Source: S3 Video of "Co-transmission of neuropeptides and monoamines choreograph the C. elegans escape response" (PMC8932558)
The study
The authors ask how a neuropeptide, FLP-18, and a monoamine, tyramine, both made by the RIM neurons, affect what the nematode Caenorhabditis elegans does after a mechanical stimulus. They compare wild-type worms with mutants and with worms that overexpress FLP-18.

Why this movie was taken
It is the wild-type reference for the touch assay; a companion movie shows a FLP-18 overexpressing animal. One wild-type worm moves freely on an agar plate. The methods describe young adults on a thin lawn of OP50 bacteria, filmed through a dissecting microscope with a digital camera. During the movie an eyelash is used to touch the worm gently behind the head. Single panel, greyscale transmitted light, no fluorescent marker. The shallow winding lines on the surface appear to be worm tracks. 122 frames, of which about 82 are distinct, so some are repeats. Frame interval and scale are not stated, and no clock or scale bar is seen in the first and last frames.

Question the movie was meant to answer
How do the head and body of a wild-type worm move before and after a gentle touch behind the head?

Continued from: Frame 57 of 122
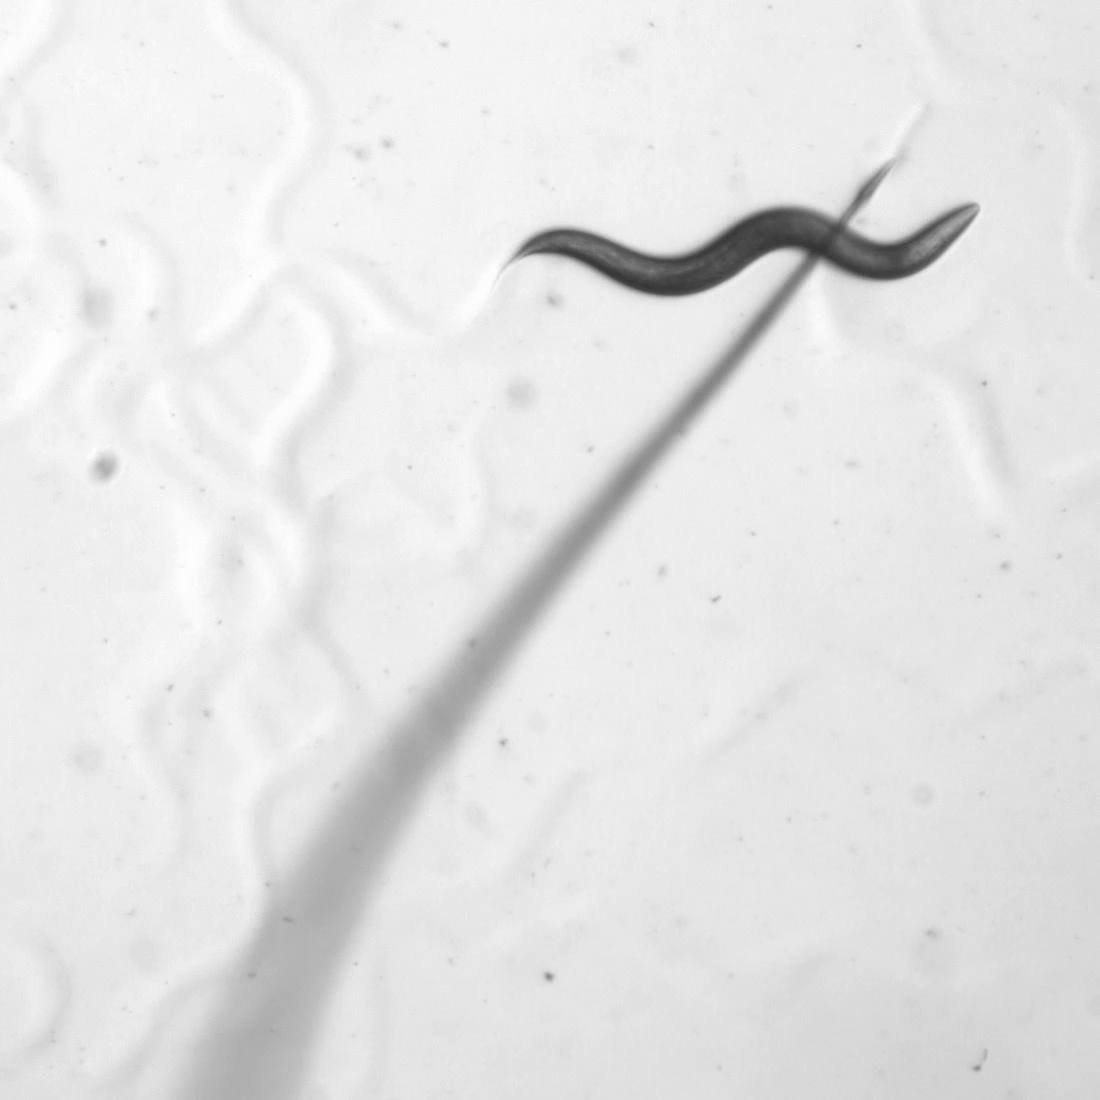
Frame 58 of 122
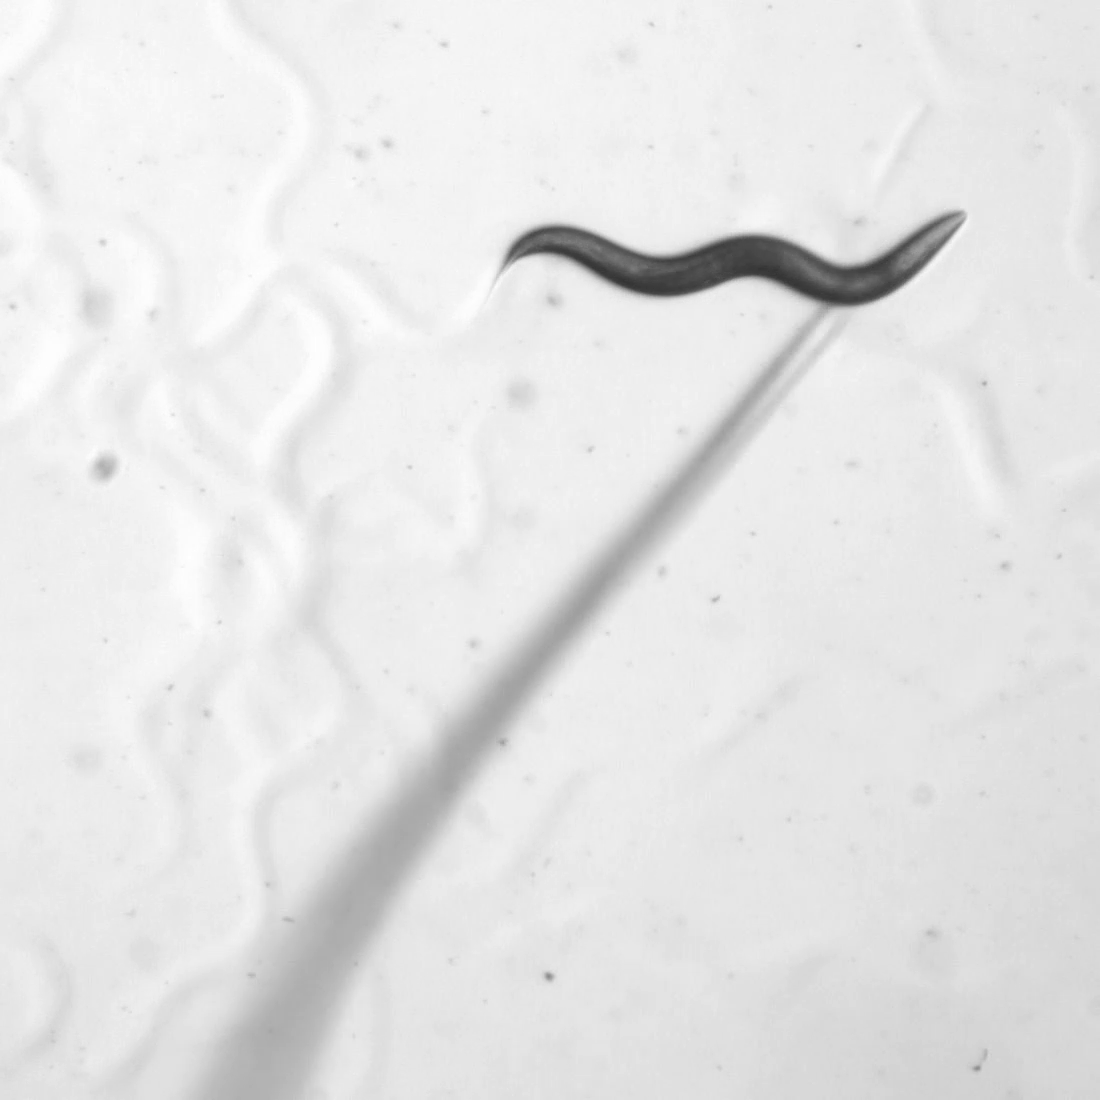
The worm is probably starting to back up. Its tail tip has slid back into its own groove for the first time, and the nose has drawn back a little, while the rear bends stay nearly fixed on the agar. A body sliding tailward through stationary bends is what a reversal wave produces. From other work, ALM and AVM input would now be favouring AVA, AVD and A-type motor neurons over the forward circuit.

Part of the movement is passive. The eyelash has been pulled across the animal, and the anterior bends have flattened and moved sideways and tailward along its path. That drag could also have pushed the tail back, so continued backing after the hair leaves would be the clearer test.

The head stays extended, with no new curl. This is compatible with RIM releasing tyramine to relax the neck through LGC-55, but one interval cannot separate that brake from stretching by the hair.

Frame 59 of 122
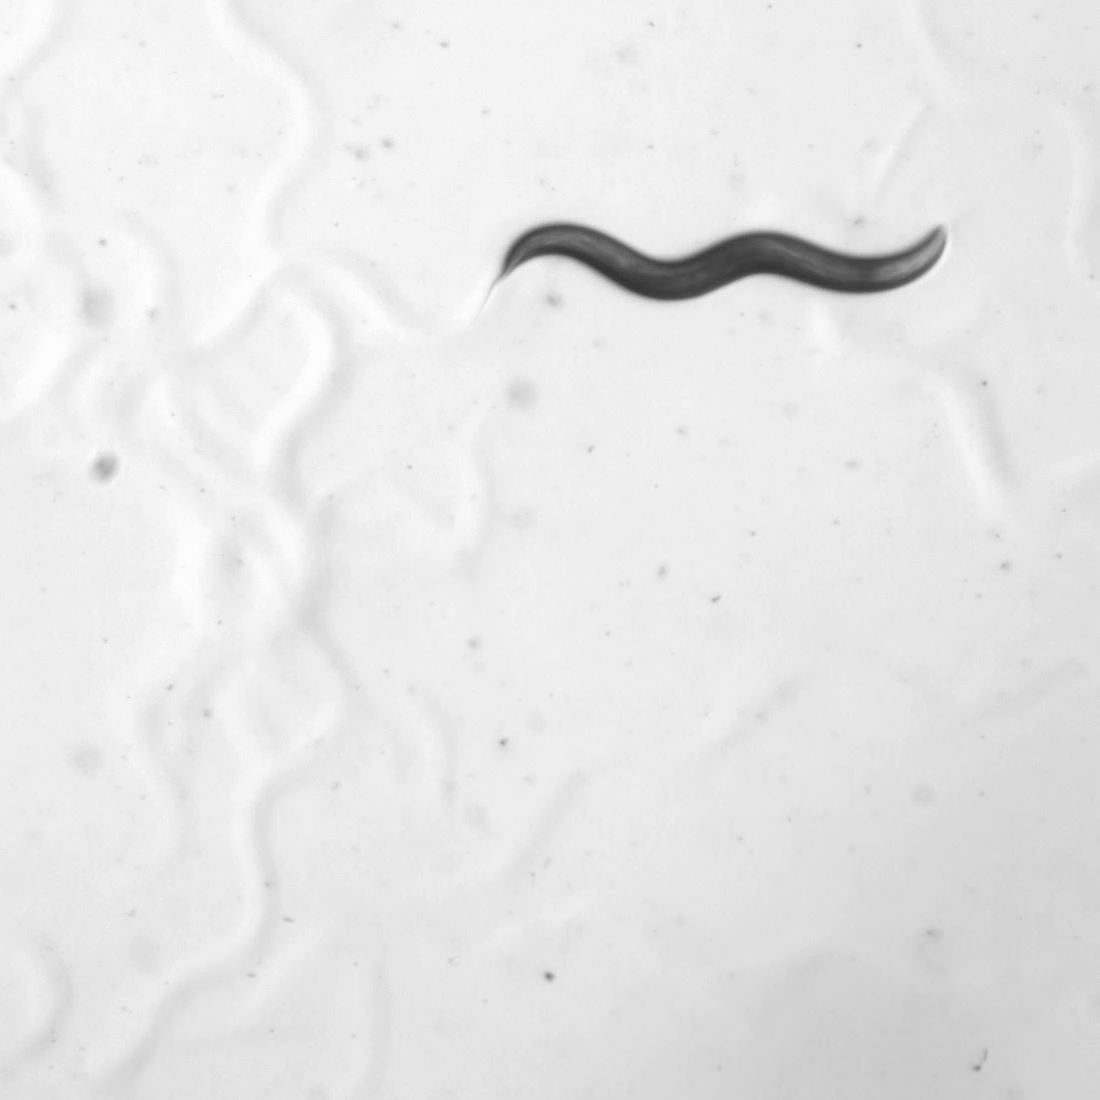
The worm is now backing up under its own power, which strengthens the reversal call made in the last note. The eyelash has gone, yet the nose has drawn back almost along the line the head just occupied and the tail has slid a little further into its groove. Meanwhile the bends have shifted slightly toward the head, and the front bend now sits closer to the nose. This is the tail-to-head wave expected when AVA, AVD and A-type motor neurons dominate. The front bend has also moved sideways, away from where the hair lay, so part of its change is probably elastic recoil, but recoil from a tailward drag would not pull the nose further back.

The head has gone from nearly straight to a single smooth curve. The approaching body bend could produce this without an active head swing, so it is compatible with tyramine relaxing the neck through LGC-55, but one interval cannot show that swings are suppressed.

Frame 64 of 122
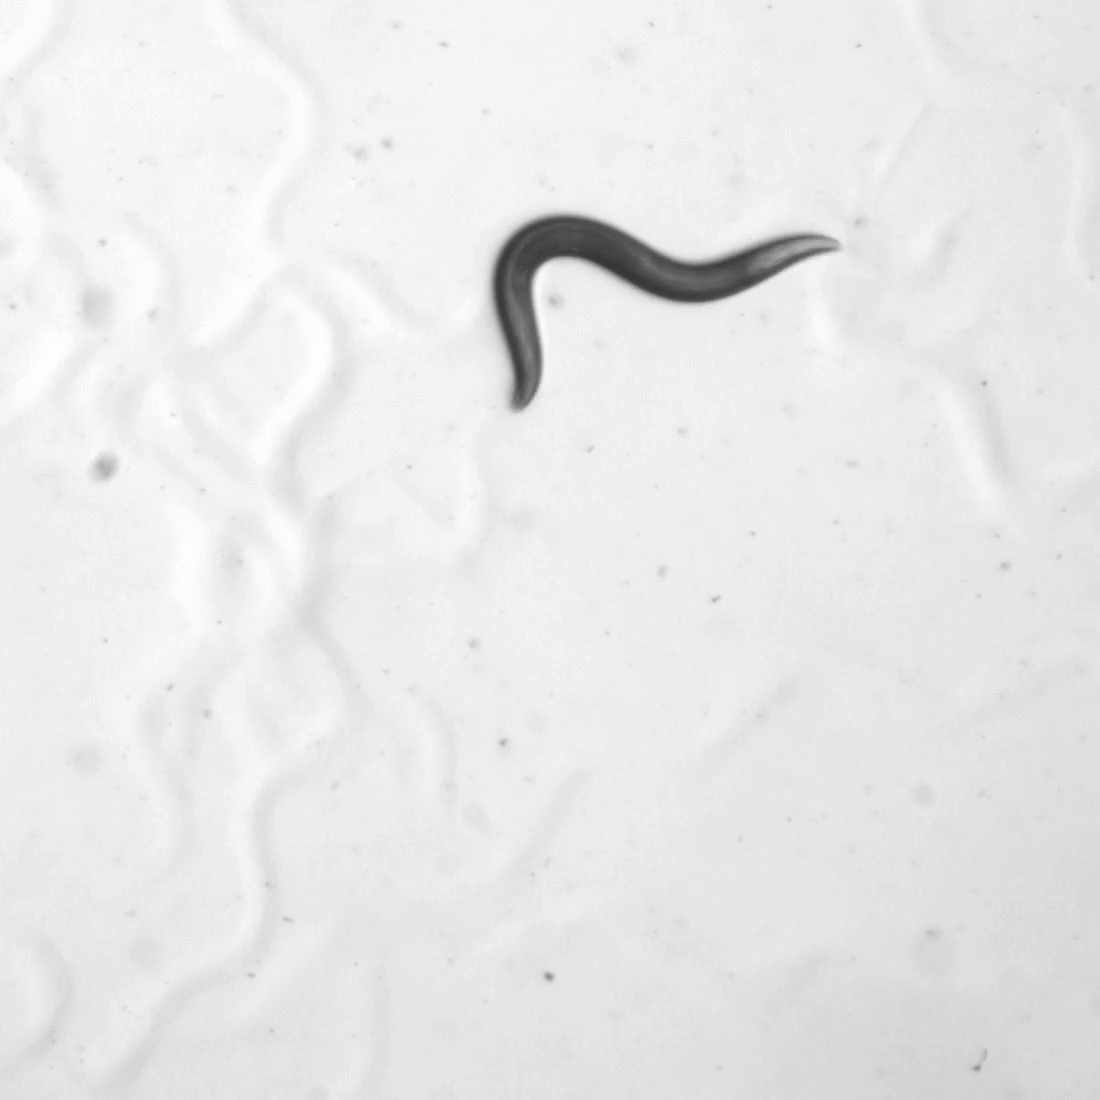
The worm is now in a full reversal, which confirms the backing call. Its tail leads and its nose withdraws, slowly at first and then at a steady pace. The bends that persist stay almost fixed on the agar, so they move toward the head relative to the body. One is the rear bend that was already there: it deepens and turns the tail off its old groove, with the thin tip at first lagging behind. This fresh path suggests that A-type motor neurons are driving contraction at the rear, rather than the worm merely sliding back along its track.

The head loses its curve abruptly at the start, and the nose sweeps sideways by about one body width while hardly withdrawing. That is more than path-following: it could be curled neck muscles relaxing, as tyramine would cause, elastic recovery from the hair's drag, or a last head swing. The nose then settles into the trough the body had just occupied, tipping one way and then the other as it passes through. That needs no active swing, so head oscillations appear suppressed from then on. In other work, worms lacking LGC-55 keep swinging their heads while backing [PMC4562599], so RIM's tyramine brake probably acts here, although the neck is only inferred to be relaxed.

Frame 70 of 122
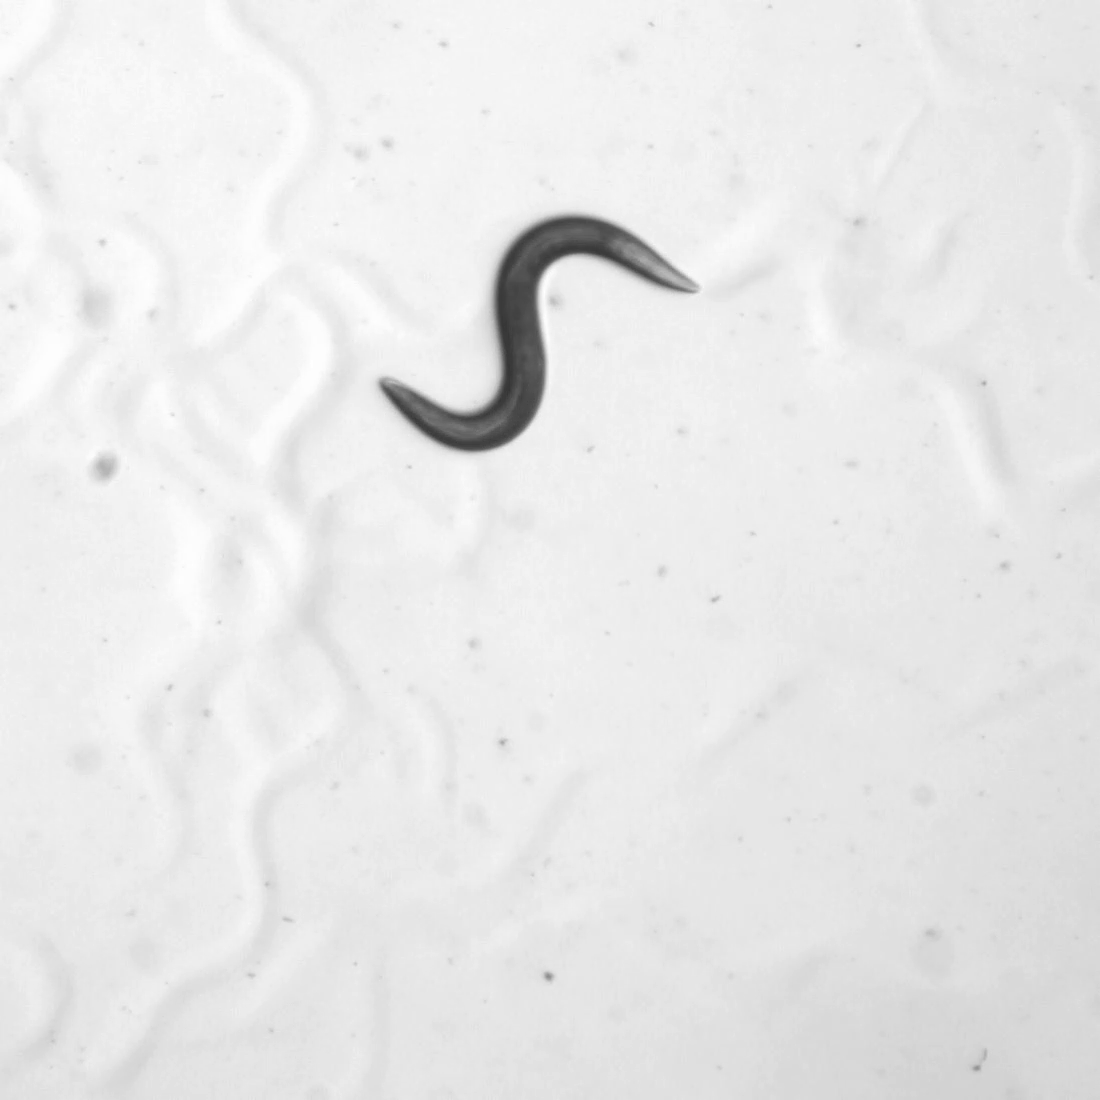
The worm keeps reversing well after the eyelash has gone, so its own circuit, not the hair's drag, is sustaining the backing. The tail has now built a wholly new bend, opposite in direction to the one that carried it off the groove, by curling its tip to the other side and then pushing on outside its old forward track. Muscles on the two sides of the rear therefore take turns contracting, as expected if A-type motor neurons, driven by AVA, are launching a tail-to-head wave. The midbody bend stays nearly fixed on the agar while the body slides through it, so there is little slipping, and the nose withdraws at a fairly even pace.

The head passes out of the trough and ends nearly straight, leaving a fresh groove ahead of the nose. Its change of angle follows the path already taken by the body, with no extra side-to-side swing, unlike the small nose movements before the touch. This strengthens the case for suppressed head oscillation and fits tyramine acting through LGC-55, although release from RIM is not observed.

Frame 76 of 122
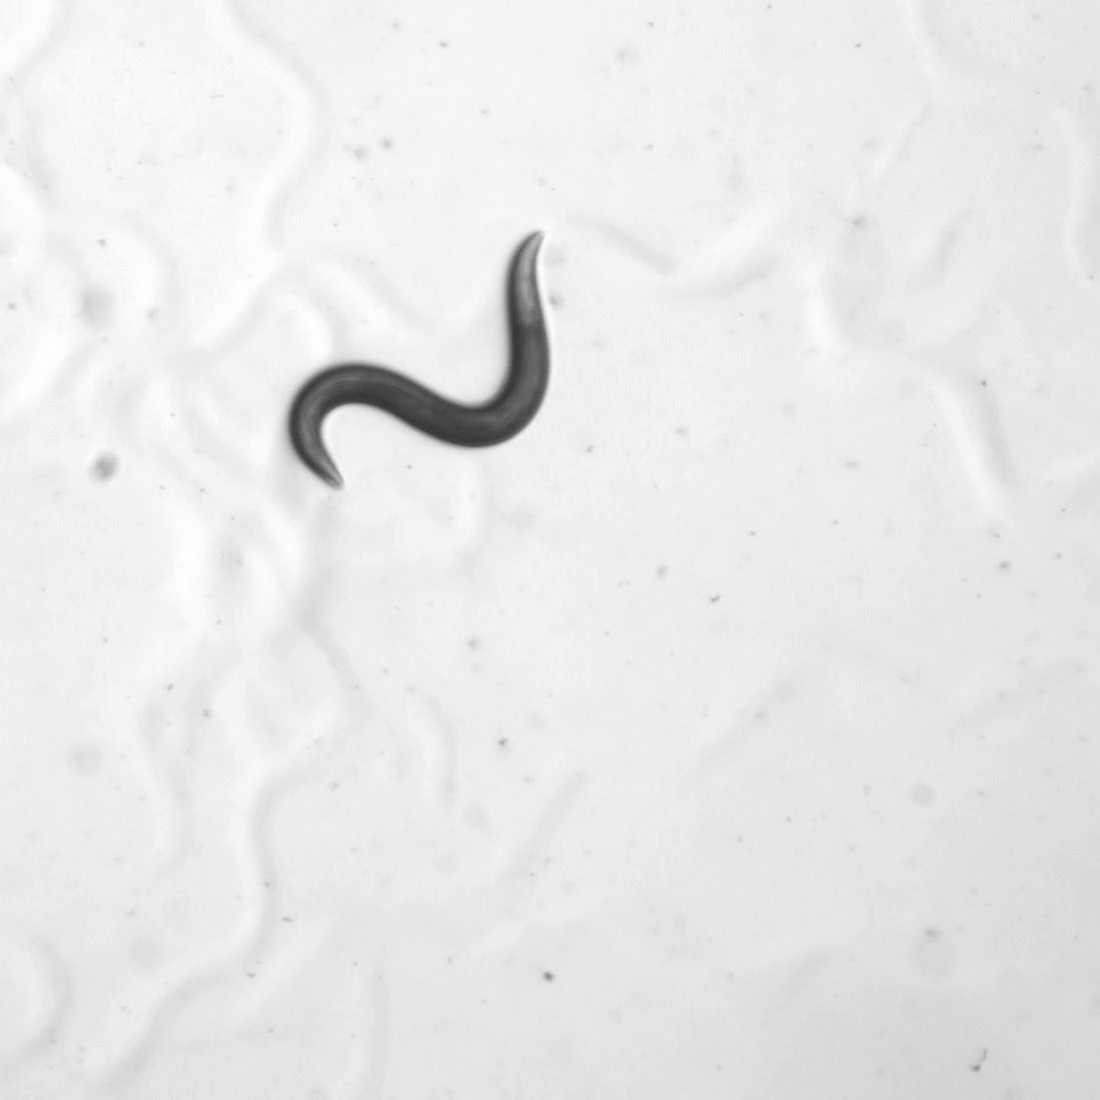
The worm is still reversing, and the tail-to-head wave has added a second new bend. The tail tip curls over to the opposite side from its last bend, then keeps moving tail-first until it hooks back sharply. Meanwhile the trough behind midbody stays fixed on the agar as the body slides through it, so that bend now lies nearer the head. This continued alternation, long after the hair left, fits AVA and A-type motor neurons holding the backing state. The tight hook could reflect strong contraction on one side of the rear, or just the slender tail bending easily.

The head withdraws steadily around the crest the body had just occupied, bending with it and then straightening as it comes out, and leaves an empty groove behind. The nose stays within that old path, with no added back-and-forth swing. Suppression has therefore lasted through another full bend, which fits continued tyramine action through LGC-55, although stiffness alone could help the head follow the groove. FLP-18's contribution cannot be read from this animal alone.

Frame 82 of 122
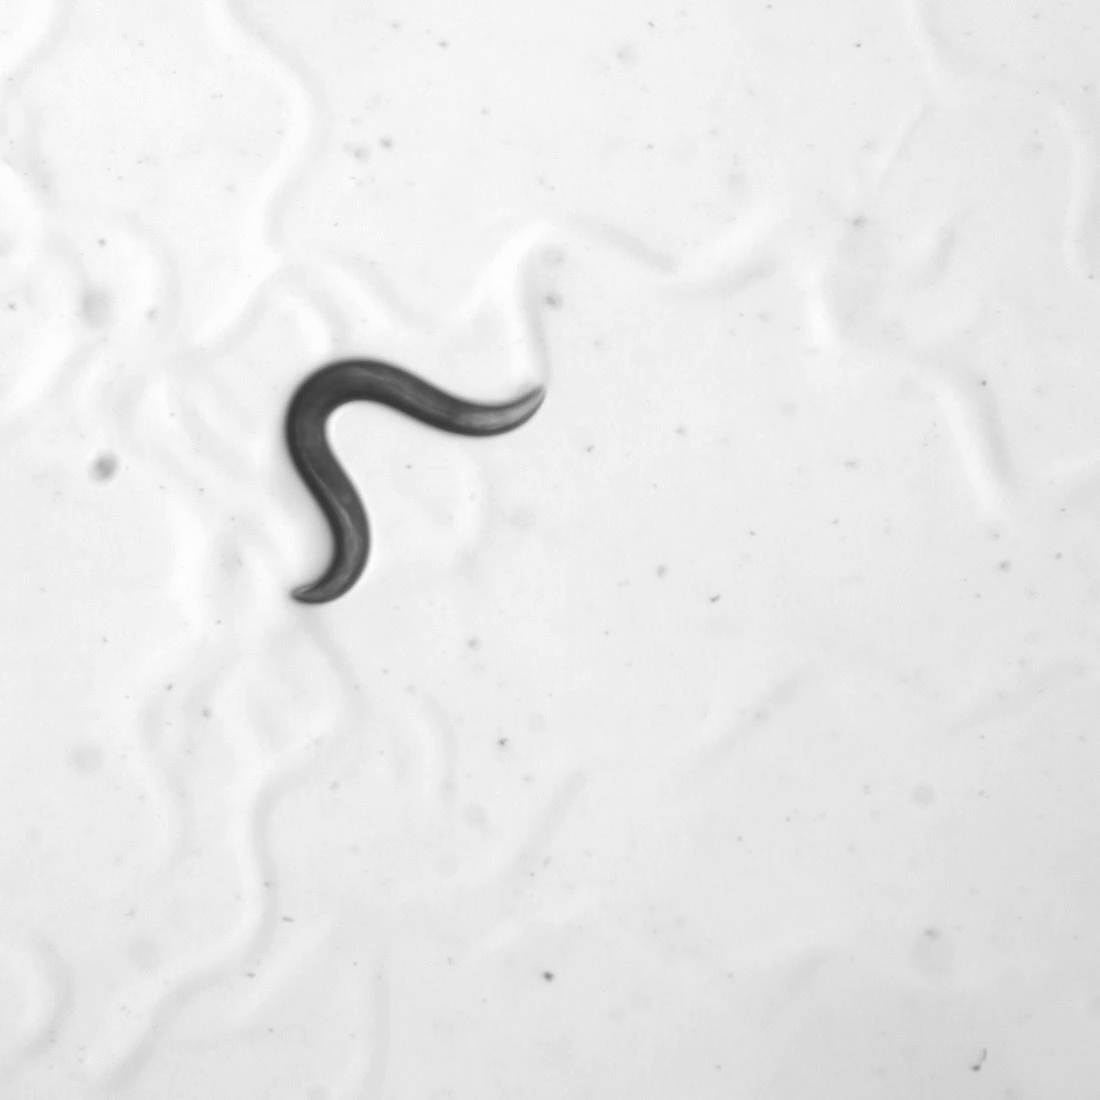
The worm is still reversing at a fairly even pace, and its tail has begun a third new bend. The hook that closed the last interval has become a broad, deep bend near midbody: it stays almost fixed on the agar while thicker body slides back into it. That settles one question from the last note, because a bend passed on to the stouter midbody must be held by muscle contraction and cannot be just a slender tail flexing. The tail first straightens, then curls to the opposite side as it moves on, so opposing rear muscles are still alternating, as expected if AVA and A-type motor neurons keep launching the wave.

The head swings through a large angle, but only by withdrawing around the trough that the body had occupied. Its nose stays at the end of the freshly emptied groove and makes no separate sideways sweeps. Suppression of head oscillation therefore appears to persist, probably through tyramine and LGC-55. No return to forward crawling is visible.

